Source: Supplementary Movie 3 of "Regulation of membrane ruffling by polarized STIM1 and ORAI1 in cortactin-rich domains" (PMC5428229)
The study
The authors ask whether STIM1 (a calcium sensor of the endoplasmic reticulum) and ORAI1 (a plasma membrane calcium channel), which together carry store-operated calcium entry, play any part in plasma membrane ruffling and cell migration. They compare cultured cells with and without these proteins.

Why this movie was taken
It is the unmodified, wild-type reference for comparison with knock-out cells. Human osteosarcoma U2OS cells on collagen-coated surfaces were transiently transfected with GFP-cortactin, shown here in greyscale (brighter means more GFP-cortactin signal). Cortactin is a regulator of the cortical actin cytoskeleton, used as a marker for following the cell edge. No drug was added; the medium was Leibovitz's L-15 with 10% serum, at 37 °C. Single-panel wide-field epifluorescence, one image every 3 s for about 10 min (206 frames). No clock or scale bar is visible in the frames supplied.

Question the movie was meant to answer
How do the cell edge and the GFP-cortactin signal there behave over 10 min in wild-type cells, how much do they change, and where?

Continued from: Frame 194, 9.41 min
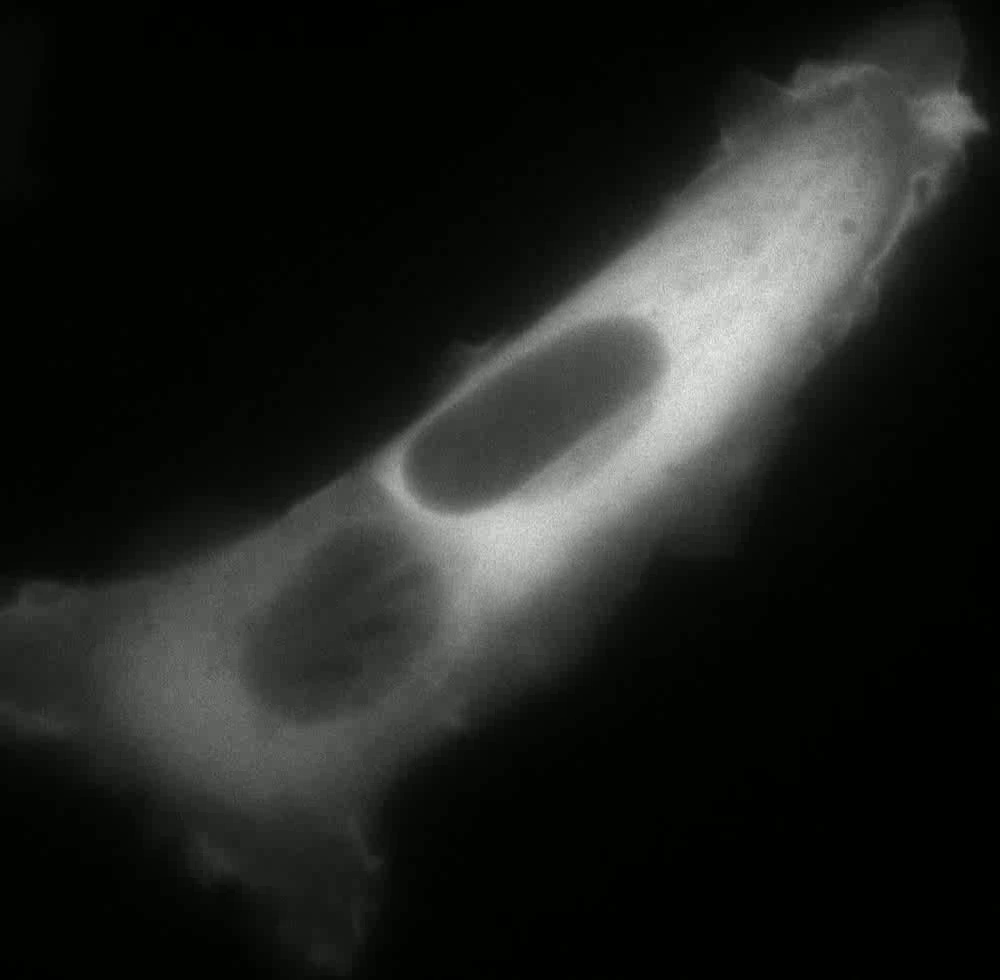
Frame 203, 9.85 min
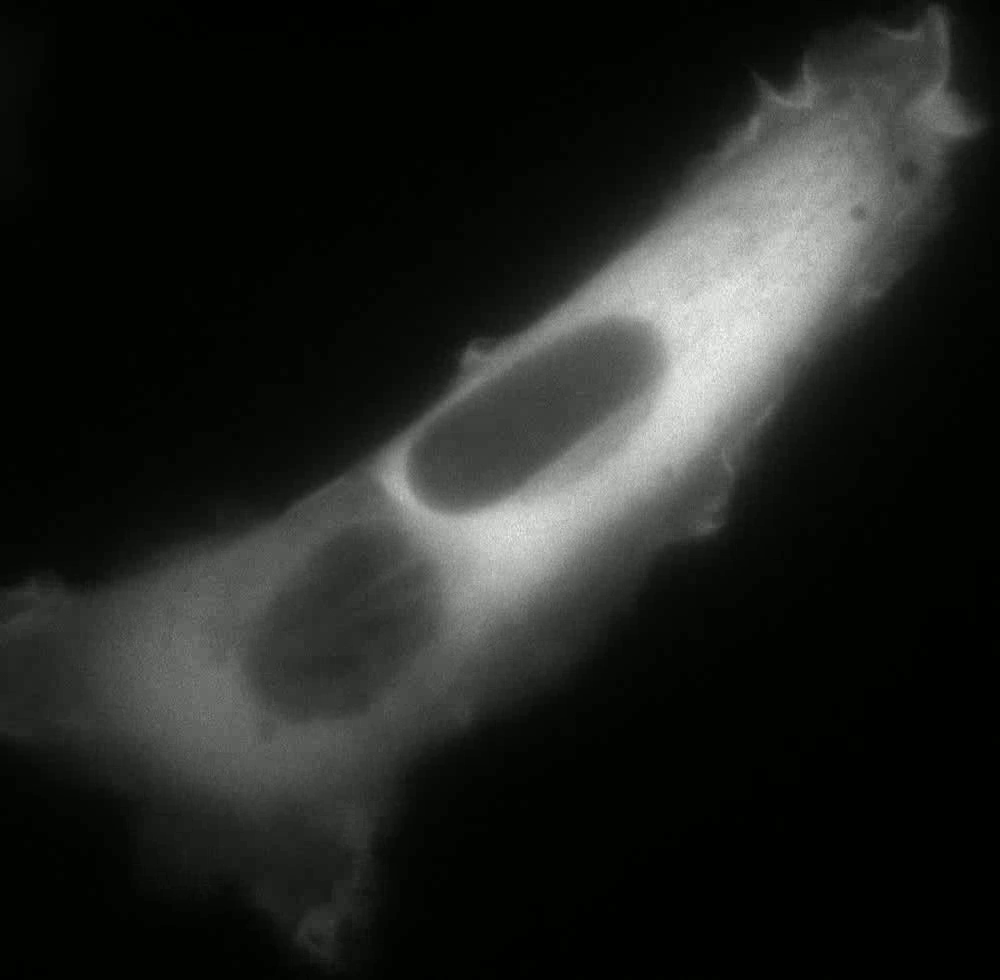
The brighter cell starts ruffling on membrane it has just extended. At the tip, the large cortactin-poor sheet gains a rim along its outer side, plus a short arc at its apex by 9.85 min. The shoulder arch sharpens into a crescent, and the dense corner patch spreads and dims. The lamella beside the nucleus follows the same order, with a cortactin line appearing at 9.56 min, lengthening by 9.66 min and edging a small lobe by 9.85 min.

Below the corner, the flank line dissolves as faint lamella passes it. Its small ring loses its bright wall from 9.66 min, but the dark centre stays as a round spot slightly inside the edge. The ruffle may have closed into a macropinosome; in macrophages, however, ruffles that look closed can still fail to seal and collapse back (PMC8355319), and fluid uptake is not shown.

The opposite flank's small protrusion rounds up and brightens. The dimmer cell's lobe forms another ring at its point while its side crests fade. Both nuclei have hardly moved, so wild-type edges remodel continually here without clear net migration.

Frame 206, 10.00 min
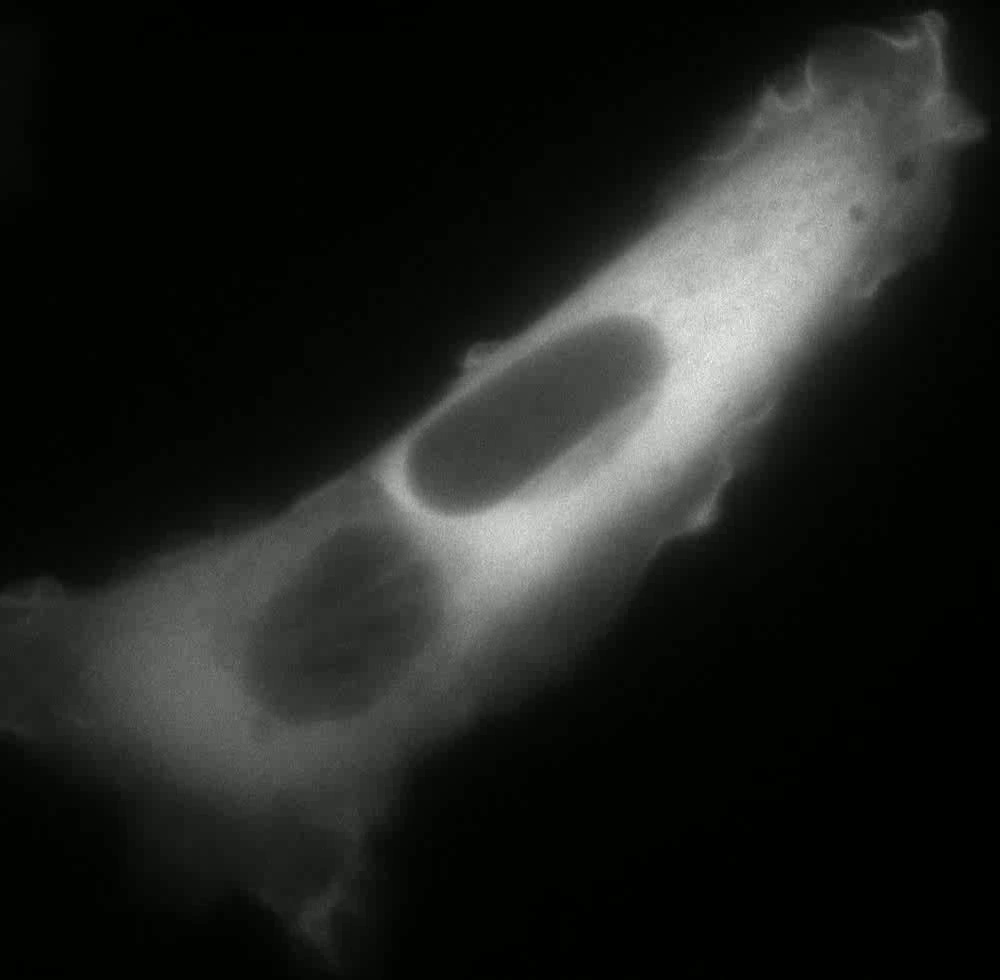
The brighter cell consolidates ruffles on its newest membrane. At the tip, the apical arc sharpens and meets the outer rim, so cortactin now lines much of the recently extended sheet. The corner patch meanwhile thins to a small point and the shoulder spike shortens. Beside the nucleus, the small lobe's separate cortactin marks draw into one line ending in a bright point by 9.95 min as its lower margin straightens and pulls in, probably a detached edge folding up. Just tipward, a short line bows outward into a small rim, while a cortactin-edged point becomes clearer further along the flank.

The dimmer cell's second ring opens into a streak without visibly closing, so rings here need not mark uptake. Both dark spots near the brighter cell's corner persist, but nine seconds cannot confirm a macropinosome.

Over ten minutes these wild-type edges repeatedly protruded, ruffled and retracted at largely independent sites, mainly the tip, active flank and dimmer cell's lobes, while the nuclei barely moved.

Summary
These U2OS cells remodel their edges through local cycles: thin lamella extends, cortactin-rich rims or folds appear, and the membrane draws in or protrudes again. In other cells, Rac and Arp2/3 build branched actin that cortactin stabilises; that machinery is inferred here. Most GFP-cortactin stays in the cytoplasmic pool, with a smaller, changing share at the edge. At 0.00 min ruffles occupy the brighter cell's far end, its active flank and the dimmer cell's margin. Between 1.56 and 2.44 min separate cortactin sites on the active flank join in steps into one long rim, then new lamella passes it by 2.93 min. Ruffling covers the tip's opposite-flank side by 5.95 min, breaks up by 6.49 min and resumes from 7.51 min. A long rim forms beside the brighter cell's nucleus by 8.44 min, again by fusion of separate spots, and has largely gone by 8.98 min. A new sheet at the tip gains rims by 9.85–10.00 min. The dimmer cell's lobes repeatedly extend and fold back. The outlined cell area stays within about 3% and both nuclei shift together by only about 5% of a nuclear length, so neither cell clearly migrates.

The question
The movie answers where clearly and how much in relative terms. Per 9 s, the edge moves about three times as far on the dimmer cell's lobes, and more than twice as far at the brighter cell's tip, as on the quiet flank beside the nuclei; the active flank lies between. Edge cortactin varies most at the tip and corner. Compare 0.00, 2.20, 6.49, 8.49 and 10.00 min. Sites reorganise over tens of seconds, whereas 3 s pairs (8.05–8.10, 8.49–8.54 min) differ mainly by illumination flicker. There is no scale bar, and wide-field folds brighten without recruitment. In the study's STIM1-KO and ORAI1-KO movies the edge moves about half and a little over a third as far per 9 s, in pixels, which agrees with the same group's statement that ORAI1 knock-out reduces ruffling (PMC7171199). One field per condition, possibly at different scales, cannot establish the wild-type range or the size of either protein's effect.

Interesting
1. Protrusion often precedes the cortactin rim (3.95–4.34, 7.61–8.05, 9.41–9.85 min), and elsewhere the rim follows retraction (6.73–7.02 min). Along the brighter cell's tip and active side, rims are not brightest while the edge advances fastest, and by most ways of drawing the edge they peak about 10 s after it draws in. Rims may mark stalling or folding edges more than advance. Moderate confidence, since the exact lag depends on how the edge is drawn; test with TIRF or confocal imaging of cortactin, Arp2/3 and a membrane marker, which separates folding from recruitment.

2. A dark spot beside the brighter cell's corner can be followed without a break for ten minutes and travels inward toward the nucleus, about a third of a nuclear length. A second one starts as the centre of a small cortactin ring near 8.8 min and remains as a round spot after the ring fades. They could be macropinosomes from closed ruffles. Moderate confidence that both are persistent vesicle-like bodies, low that they took up fluid; test with fluorescent dextran.

3. The small protrusion on the quiet flank beside the brighter cell's nucleus recurs at almost the same place, from a faint bump at 0.00 min to a rounded knob at 10.00 min. The dimmer cell's margin streak likewise returns to one site near 5.3, 6.7 and 7.6 min. A lasting adhesion or cortical weak point could fix such sites. The recurrence is fairly certain, the cause is not; test with paxillin and myosin II imaging.

